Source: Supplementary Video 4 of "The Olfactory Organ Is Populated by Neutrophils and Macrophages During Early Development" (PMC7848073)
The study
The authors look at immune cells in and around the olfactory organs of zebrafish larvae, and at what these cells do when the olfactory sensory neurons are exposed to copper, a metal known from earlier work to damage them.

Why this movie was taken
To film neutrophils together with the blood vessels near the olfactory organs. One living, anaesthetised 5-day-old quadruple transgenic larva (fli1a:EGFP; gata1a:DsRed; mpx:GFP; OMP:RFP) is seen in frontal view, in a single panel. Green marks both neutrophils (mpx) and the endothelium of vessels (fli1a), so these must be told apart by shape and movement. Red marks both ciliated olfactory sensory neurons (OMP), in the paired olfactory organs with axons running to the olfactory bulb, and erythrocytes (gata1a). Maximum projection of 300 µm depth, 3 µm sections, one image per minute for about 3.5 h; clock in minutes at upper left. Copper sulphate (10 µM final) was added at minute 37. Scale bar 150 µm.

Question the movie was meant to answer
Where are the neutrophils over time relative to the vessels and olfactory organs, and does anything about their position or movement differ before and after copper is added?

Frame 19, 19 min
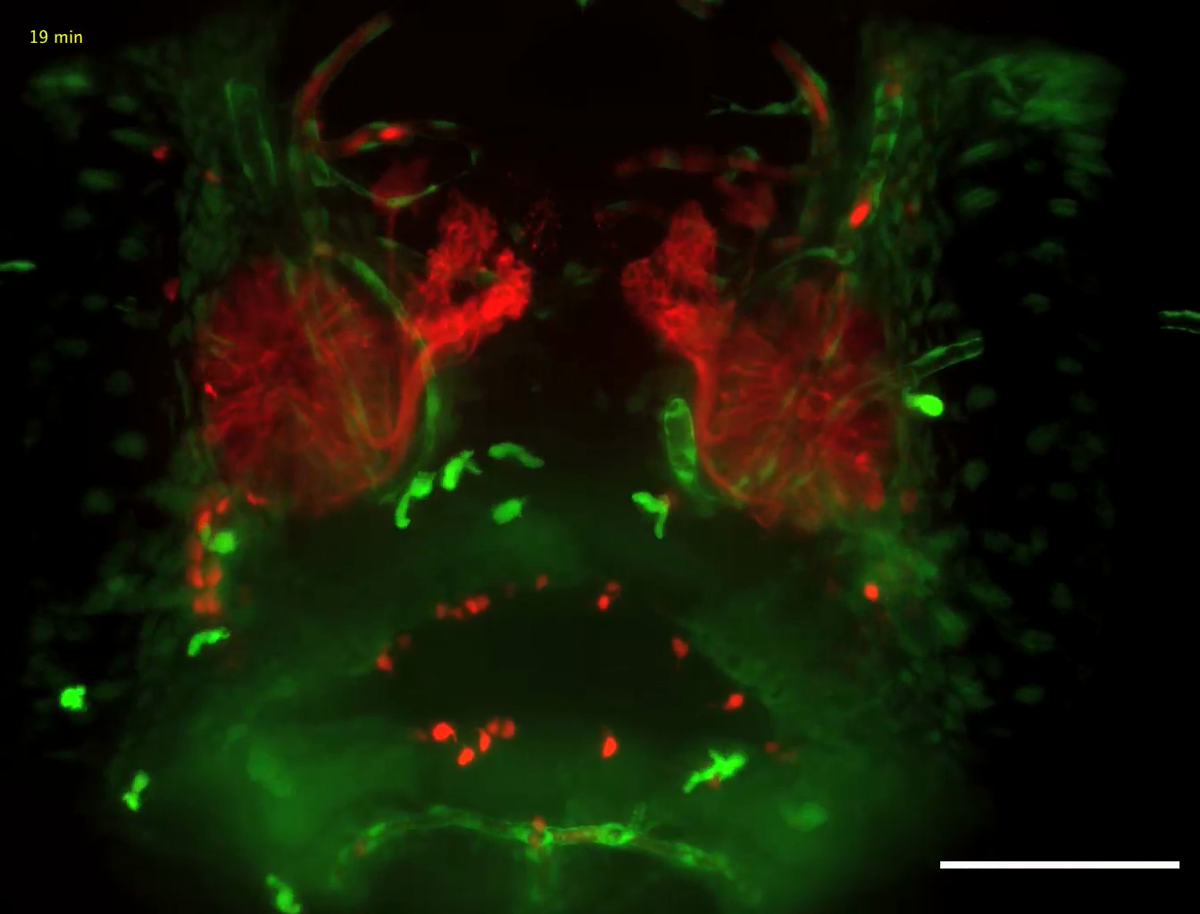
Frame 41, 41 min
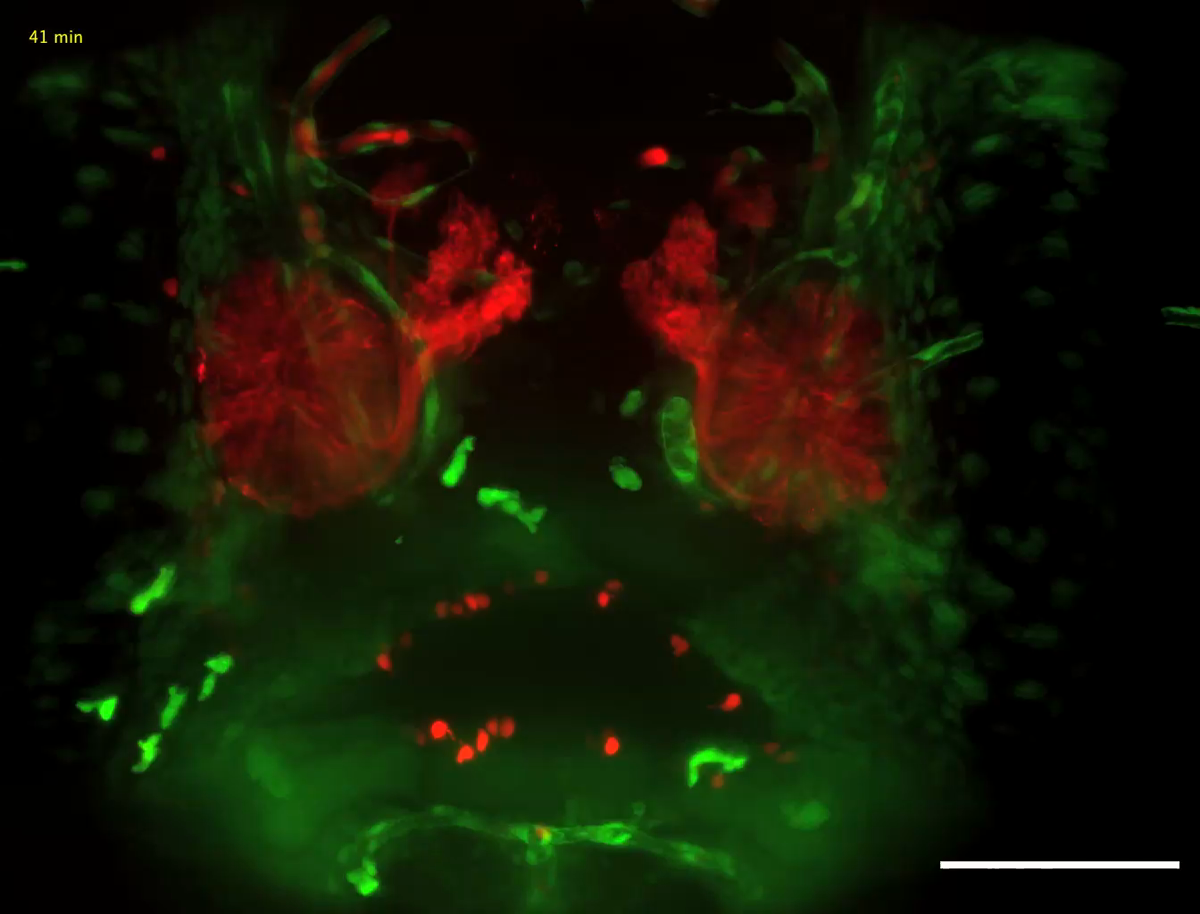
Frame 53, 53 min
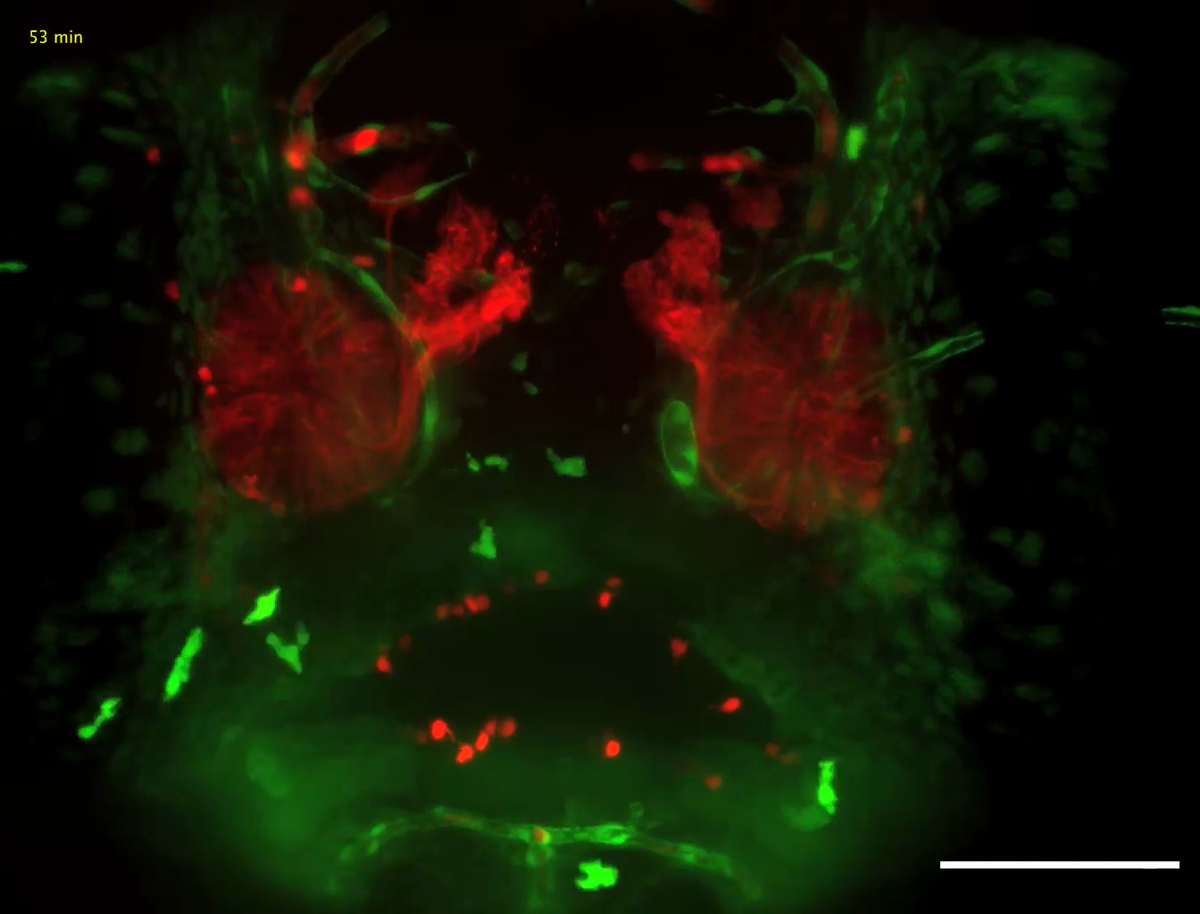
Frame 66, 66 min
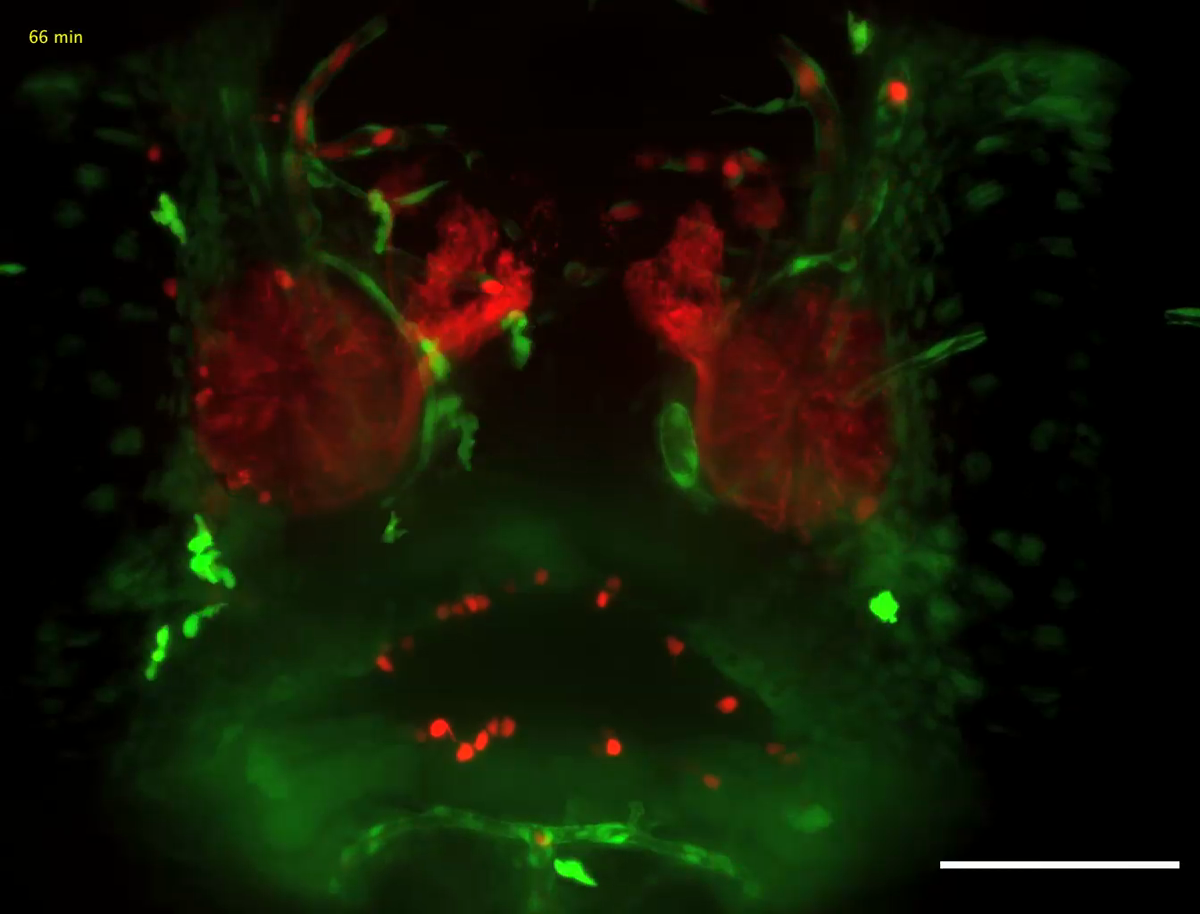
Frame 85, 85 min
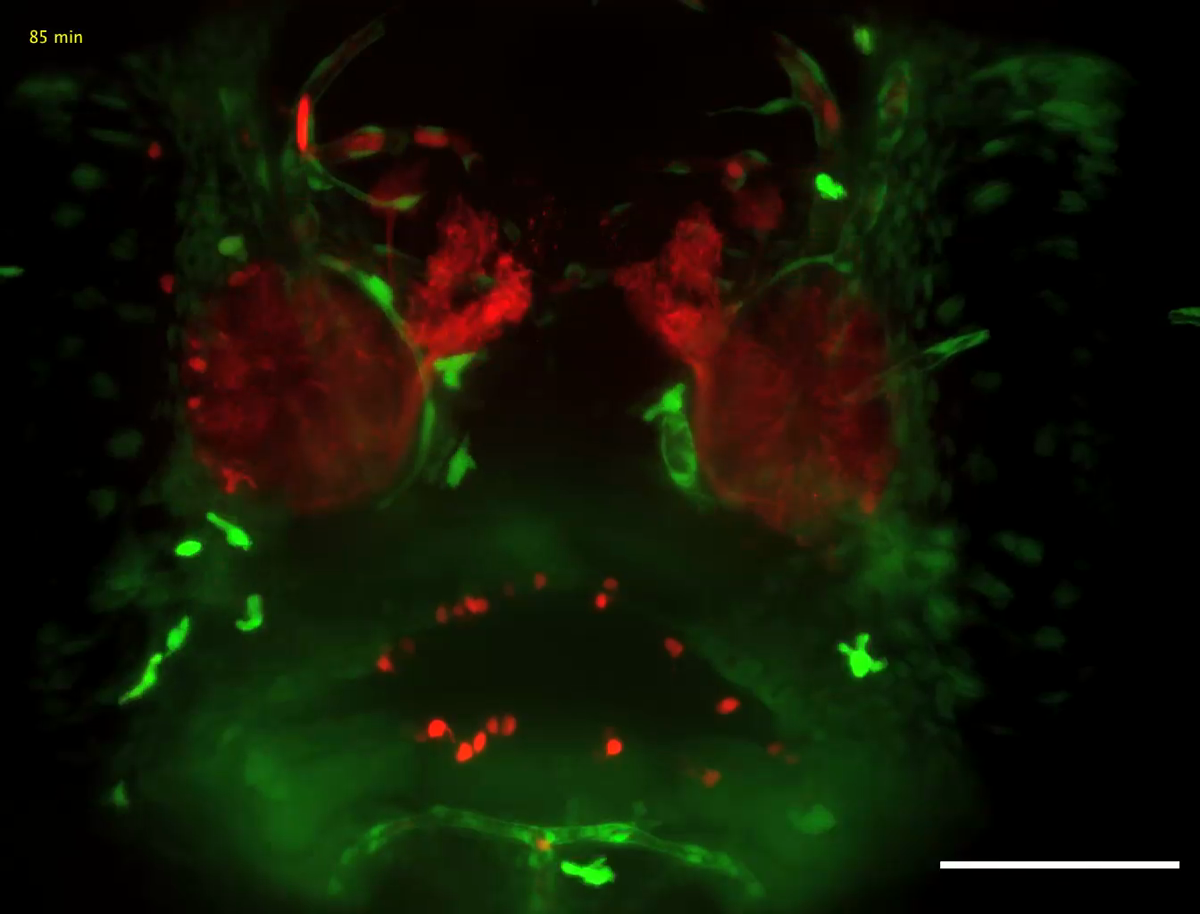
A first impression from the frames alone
The organ's internal medial architecture disappears and the organ rounds up soon after copper. Frames: up to about 44 min the medial half holds a comb-like set of pale bands in the green channel and a U-shaped OMP-positive loop, neither explained by the markers. Both blur by 50-57 min. By 63-75 min they are gone, and the organ has a smooth round outline with the medial OMP signal reduced to a simple curve. Later the medial half shows only a diffuse haze. Inference: the epithelium or nasal pit may swell, unfold or change tension, or its ordered dendrites and supporting cells may collapse. Such a whole-organ shape change starts before clear neutrophil gathering and could itself alter access for neutrophils. A small rotation of the head or a focus change is the main alternative.

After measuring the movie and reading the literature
Copper quickly erases fine structure in fish nose
In one zebrafish larva, unidentified green strands inside both olfactory organs lose half their contrast about 10 to 14 minutes after copper is added, and nerve-cell detail fades over a similar or slower course, without convincing evidence that the organs themselves round up.

What cannot be tested comes first. There is no untreated time-lapse, z-stack, identity marker or death marker for this movie, and only one fish carries the green vessel reporter before and after copper. Cause and mechanism are therefore inferred.

The larval olfactory organ is a cup of epithelium open to the water, so copper reaches its cells directly. The first reader saw internal architecture vanish in one organ and suggested that the organ rounds up. The first half holds; the second is not established.

Before copper, the first organ holds thin green bands and a U-shaped OMP bundle. The other organ, not mentioned by the reader, holds long green strands and short flask-shaped profiles. All 3 measured green groups, in 2 of 2 organs, start to fade at frames 35-36 and have lost half their contrast by 47-51. OMP dendrite texture starts to fade at the same time and is below half at 52-56; the U-loop follows at 66 and the nerve and bulb near 116. The order green-before-dendrites is too close to claim.

Green on the bands at frame 50 is 0.63-0.70 of its earlier value, lower than in 8 of 9 control regions (0.74-0.96). The ninth, a lateral streak outside the organ, fell further. Other points count against a clean story: onset falls a minute or two before the nominal copper time, compression adds steps, left vessels fade partly, and the right medial vessel moves about 2 pixels by frame 57-60. Organs and bulbs otherwise register within about half a pixel to frame 60.

Organ size changes by a few per cent to frame 76, with opposite signs in the two organs. The first organ's mask becomes transiently more circular, 0.67 to 0.79, and then returns. This may be real smoothing or the loss of internal lines and stray pixels.

The best explanation is acute copper injury to epithelial cells. Leakage or quenching of GFP and the cells' identity are untested. A later adult study describes mpx:GFP columnar cells like sustentacular cells; fine fli1a vessels remain possible.

Prompt organ-selective OMP fading is clear in 1 of 3 other copper movies (Video 2). In Video 3 the bulb fades as much as the organ and the bundle is lost before copper; Video 1 barely changes.

The source paper reports copper-induced OSN loss, and Fig 8C'/D' shows the comb before and not after, unannotated. The event is largely known copper damage; what is left is an unexplained green pattern lost within minutes.

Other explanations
1) Head rotation, drift or local displacement (about 15%): against it, near sub-pixel registration of organs and bulbs to frame 60, a 300 um projection, and bilateral timing. For it, a 2 px move of the right medial vessel by 57-60, left-side drift by 66, a lateral streak that falls with the bands, and Video 3, where the medial bundle is lost before copper.
2) Photobleaching as the main cause (about 5%): bands are about flat from 12 to 34 and then break; a general green decline contributes later.
3) Swelling, unfolding or tension change (about 10%): size changes are a few per cent to frame 76 and opposite in sign; for it, transient circularity rise in the first organ and the rising second-organ radius.
4) Copper quenching of GFP without cell damage (about 25% as a contributor): fits the speed; does not explain lost OMP texture or TUNEL at 4 h. Untested.
5) Bands are fine vessels or perivascular cells (about 25%): the paper describes fli1a branches enclosing the organ, but its arrows mark the outer vein, not the inner comb. Untested.
6) Video compression: explains steps, not the continuous decline.
Rivals 4 and 5 concern mechanism or identity and overlap with the main explanation.

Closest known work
Nearest: PMC7848073 (source, opened): same fish, same dose, OMP loss and organ cell death at 4 h. Left as new: loss of an unmentioned inner green pattern within about 15 min, in one fish.
PMC9186071 (opened, passages; follow-up in adults): columnar mpx:GFP+ cells resembling sustentacular cells, a few also six4b:mCh+, and fli1a:EGFP vessels extending within adult olfactory epithelium. Candidate identities; fixed adult tissue, no live loss after copper.
PMC3022775 (opened, passages): 10 uM copper brings leukocytes to the lateral line in 20-40 min; similar tempo, different organ.
PMC7952648 (opened, passages): olfactory rod cells in larvae, unaffected by neomycin; not matched to these bands.
PMC3601810 and PMC5749950: abstracts in search only. Lazzari 2017 and Ma 2018, cited by the source for copper OSN death, were not opened.

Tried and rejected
Rounding by segmentation and radial outline: only a transient circularity rise in one organ, radius changes of opposite sign, threshold-dependent. Rotation by phase correlation: small to frame 60, with no shifted positive control; it failed on the left vein because neutrophils dominate. Texture/median in Videos 1-3 rises as signal fades, so only medians and pictures were used. The comb was sought in Video 1's mpx-only green and not seen, but the display is clipped. My earlier reading that green is lost before OMP dendrites was dropped: onsets coincide. Searches for fli1a in olfactory epithelium and for live copper damage found no direct match.

